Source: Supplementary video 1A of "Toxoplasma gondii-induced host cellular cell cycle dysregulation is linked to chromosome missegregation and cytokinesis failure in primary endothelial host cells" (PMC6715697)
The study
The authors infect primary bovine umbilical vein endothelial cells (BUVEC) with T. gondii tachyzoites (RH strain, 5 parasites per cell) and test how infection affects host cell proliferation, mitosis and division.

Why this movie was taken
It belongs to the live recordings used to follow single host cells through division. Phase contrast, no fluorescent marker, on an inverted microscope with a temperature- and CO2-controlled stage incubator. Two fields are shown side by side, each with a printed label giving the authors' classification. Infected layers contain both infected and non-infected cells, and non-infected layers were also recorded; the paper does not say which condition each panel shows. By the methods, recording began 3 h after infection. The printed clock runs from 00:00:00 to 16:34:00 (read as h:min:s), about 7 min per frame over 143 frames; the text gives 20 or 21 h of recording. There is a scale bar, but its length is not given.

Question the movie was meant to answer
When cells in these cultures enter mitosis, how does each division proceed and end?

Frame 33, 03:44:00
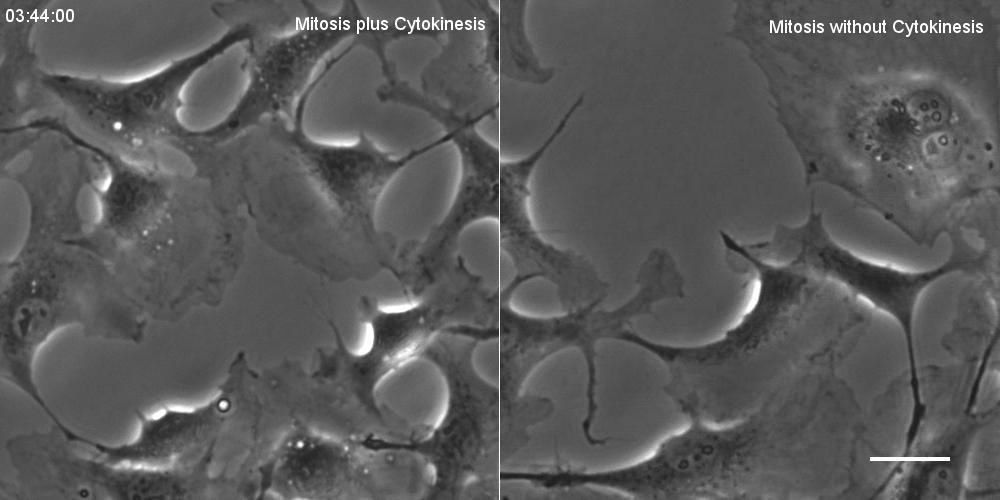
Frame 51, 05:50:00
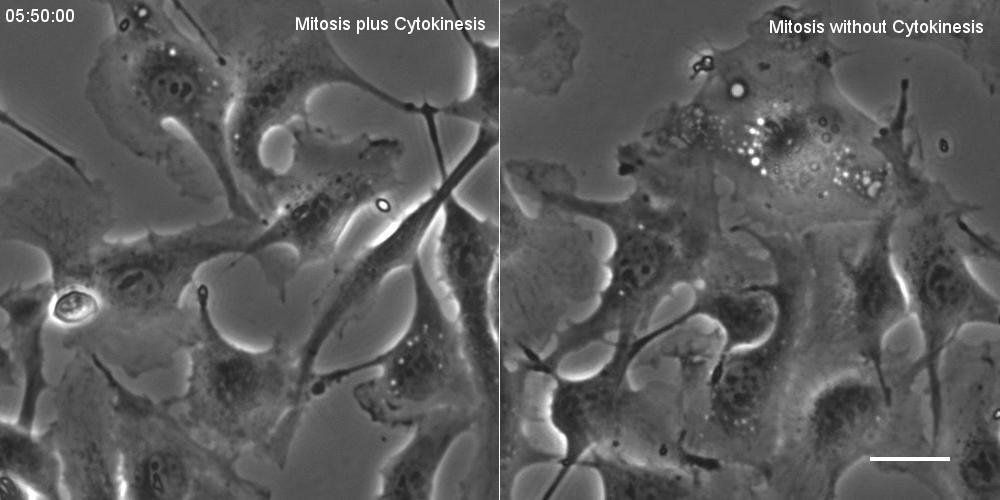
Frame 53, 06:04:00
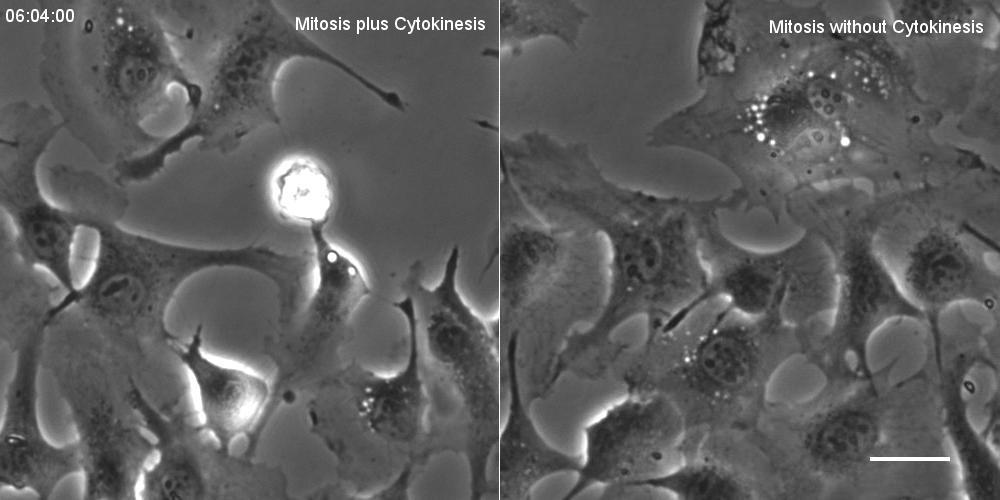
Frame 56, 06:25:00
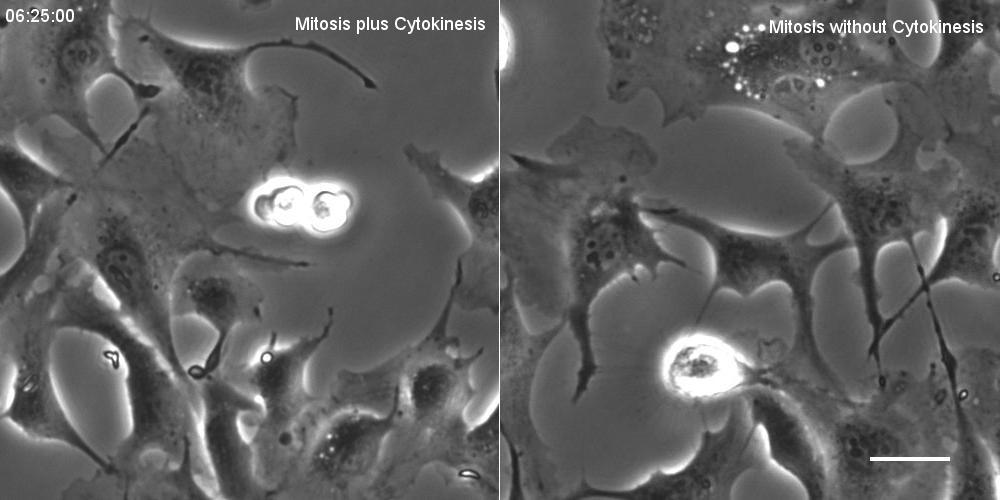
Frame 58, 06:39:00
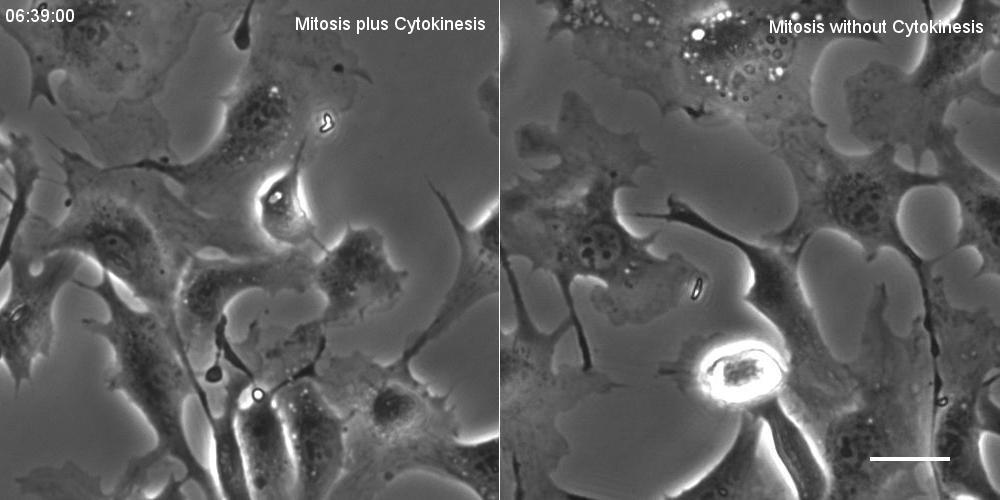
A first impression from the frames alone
The binucleate cell goes through a vesicle cycle: scattered puncta, a ring of large refractile vesicles, then apparent loss as it respreads. Seen: refractile puncta lie beside the nuclei by frames 21-25 (02:20-02:48), earlier than the 05:50 onset in my notes. They multiply by frame 53, form a ring by frames 78-82 and are largest around frames 98-122. One large vesicle looks internally divided at frame 118. By frames 138-143 the visible part of the cell is broad and thin, with mostly small, sparse puncta. Inference: the vesicles may form and coarsen by fusion and then be consumed, secreted or dispersed, so this may be a reversible state and not progressive degeneration. Lipid droplets, macropinosomes and swollen endolysosomes all remain possible. From frame 122 the cell is partly out of view, so the decline is the less certain half.

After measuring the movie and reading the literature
Cell drinks fluid and fills with bubbles
One cell with two nuclei repeatedly ruffles its edge, and bright bubbles that appear there move inward, gather in a ring of growing bubbles around the nuclei and later become fewer and smaller, which looks like ordinary bulk drinking of medium (macropinocytosis), although no dye was used to prove it.

What cannot be shown comes first: no dye marks fluid, fat, lysosomes or parasites, so the mechanism is inferred from form and movement in one cell.

The observation holds. The broad binucleate cell in the right-hand panel fills with bright vesicles and later has fewer and smaller ones. Spot area around its nuclei averages 72 px in frames 1-16, 217 in 17-30, 149 in 31-49, 614 in 50-60, 1338 in 106-121 and 453 in 133-143. It exceeds 800 px in 56 of 143 frames; the richest patch elsewhere does so in 0 of 143 in either panel, though patches next to the cell were excluded. The early values lie within the background range, and the early vesicles are accepted from the images. The decline is the less certain half: the cell is partly out of view. It remains after correcting for visible area (1343 to 584), and one large vesicle that stays in view goes from about 16 to 10 px.

The vesicles do not arise beside the nuclei. In eleven bouts scored by eye they appear at or under dark ruffles at the cell edge. These bouts were picked because vesicles followed. Inward movement was measured in one of them, from 83-93 px to about 50 px from the nuclear centre in four frames. Some ruffles, as at frames 9-10 and 59-60, gave few vesicles, and large and small vesicles overlap widely in position. The overall sequence is still that of macropinocytosis, known since the 1930s: bright droplets of medium enter at ruffles, move to the centre and shrink, and appear as large phase-bright vesicles. Droplets of fat fit poorly in origin and size. Fusion, content and mode of loss are untested.

So the first reader's 'reversible state' is partly supported: bouts of uptake with later loss, rather than one closed cycle, in one cell.

The paper does not discuss these vesicles in the parts read. Its supplement says that this panel is infected and the left one is not. An unexplained still, Fig. S1C, shows another cell with the same kind of vesicles, apparently with one nucleus. This shows that the state is not unique to this cell and probably does not need two nuclei. Video 1B has no ring, but is too short to be a fair control.

Endothelial cells are known to do this at low level, and more with growth factors. What remains new is a many-hour record in one cell. Whether infection matters would need many cells, dextran and a parasite marker.

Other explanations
Lipid droplets, about 5%: for, bright round perinuclear bodies, and host droplet number rises then falls by about 24 h in infected fibroblasts (PMC5469497); against, appearance at edge ruffles within one or two frames, and size: reported mean 0.66-1.04 um even with oleate, whereas the largest here are about a fifth of the unlabelled scale bar, and the similar vesicles in Fig. S1C are roughly 4 um by eye against a 50 um bar.
Swollen endolysosomes or degenerative vacuolation without edge uptake, about 5%: for, perinuclear ring and late dark granules; against, peripheral origin, and the cell stays motile and respreads. Later macropinosomes normally become endolysosomal, so a mixed late state is expected.
Parasite vacuoles, about 1%: dozens appear within minutes with no parasite visible inside. A spindle-shaped body between the nuclei (frames 116-122) cannot be identified.
Artefact or cell swap, about 1%: controls and tracking speak against. Cropping does contribute to the apparent decline.

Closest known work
Nearest: PMC6304743 (opened): review citing Lewis's 1930s movies of ruffling cells taking in bright droplets of medium at the edge and moving them centripetally; shrinkage is a universal part of maturation. Same sequence; macrophages and tumour cells, no infection.
PMC4689489 (opened): phase-contrast time-lapse of macropinosomes forming from ruffles in PDGF-treated fibroblasts, 'large, phase-bright vesicles'. Same look and method; 30 min films, no many-hour build-up.
PMC7463864 (opened): endothelial cells have low constitutive macropinocytosis, raised by growth factors.
PMC5469497 (opened): host lipid droplets rise then fall with Toxoplasma; other organelle and size.
PMC10996137 (opened by keyword): same topic of cell-cycle control by Toxoplasma; passages found mention only the parasite vacuole. PMC7366594 (not opened; seen).
Searches on Toxoplasma with host macropinocytosis and on binucleate cells with macropinocytosis showed no matching report. Left as new: only a many-hour record of build-up and decline in one bovine endothelial cell in an infected culture.

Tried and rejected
Whole-panel registration for drift: unreliable, moving cells dominate. First spot count gave no output, rewritten. Spot count in 1B partly scores granular texture, so an upper bound. Spindle-shaped body as a growing parasite vacuole: cannot be followed. Link to the binucleate state: weakened by the mononucleate-looking cell in Fig. S1C. Sizes in um for 1A: bar not labelled.

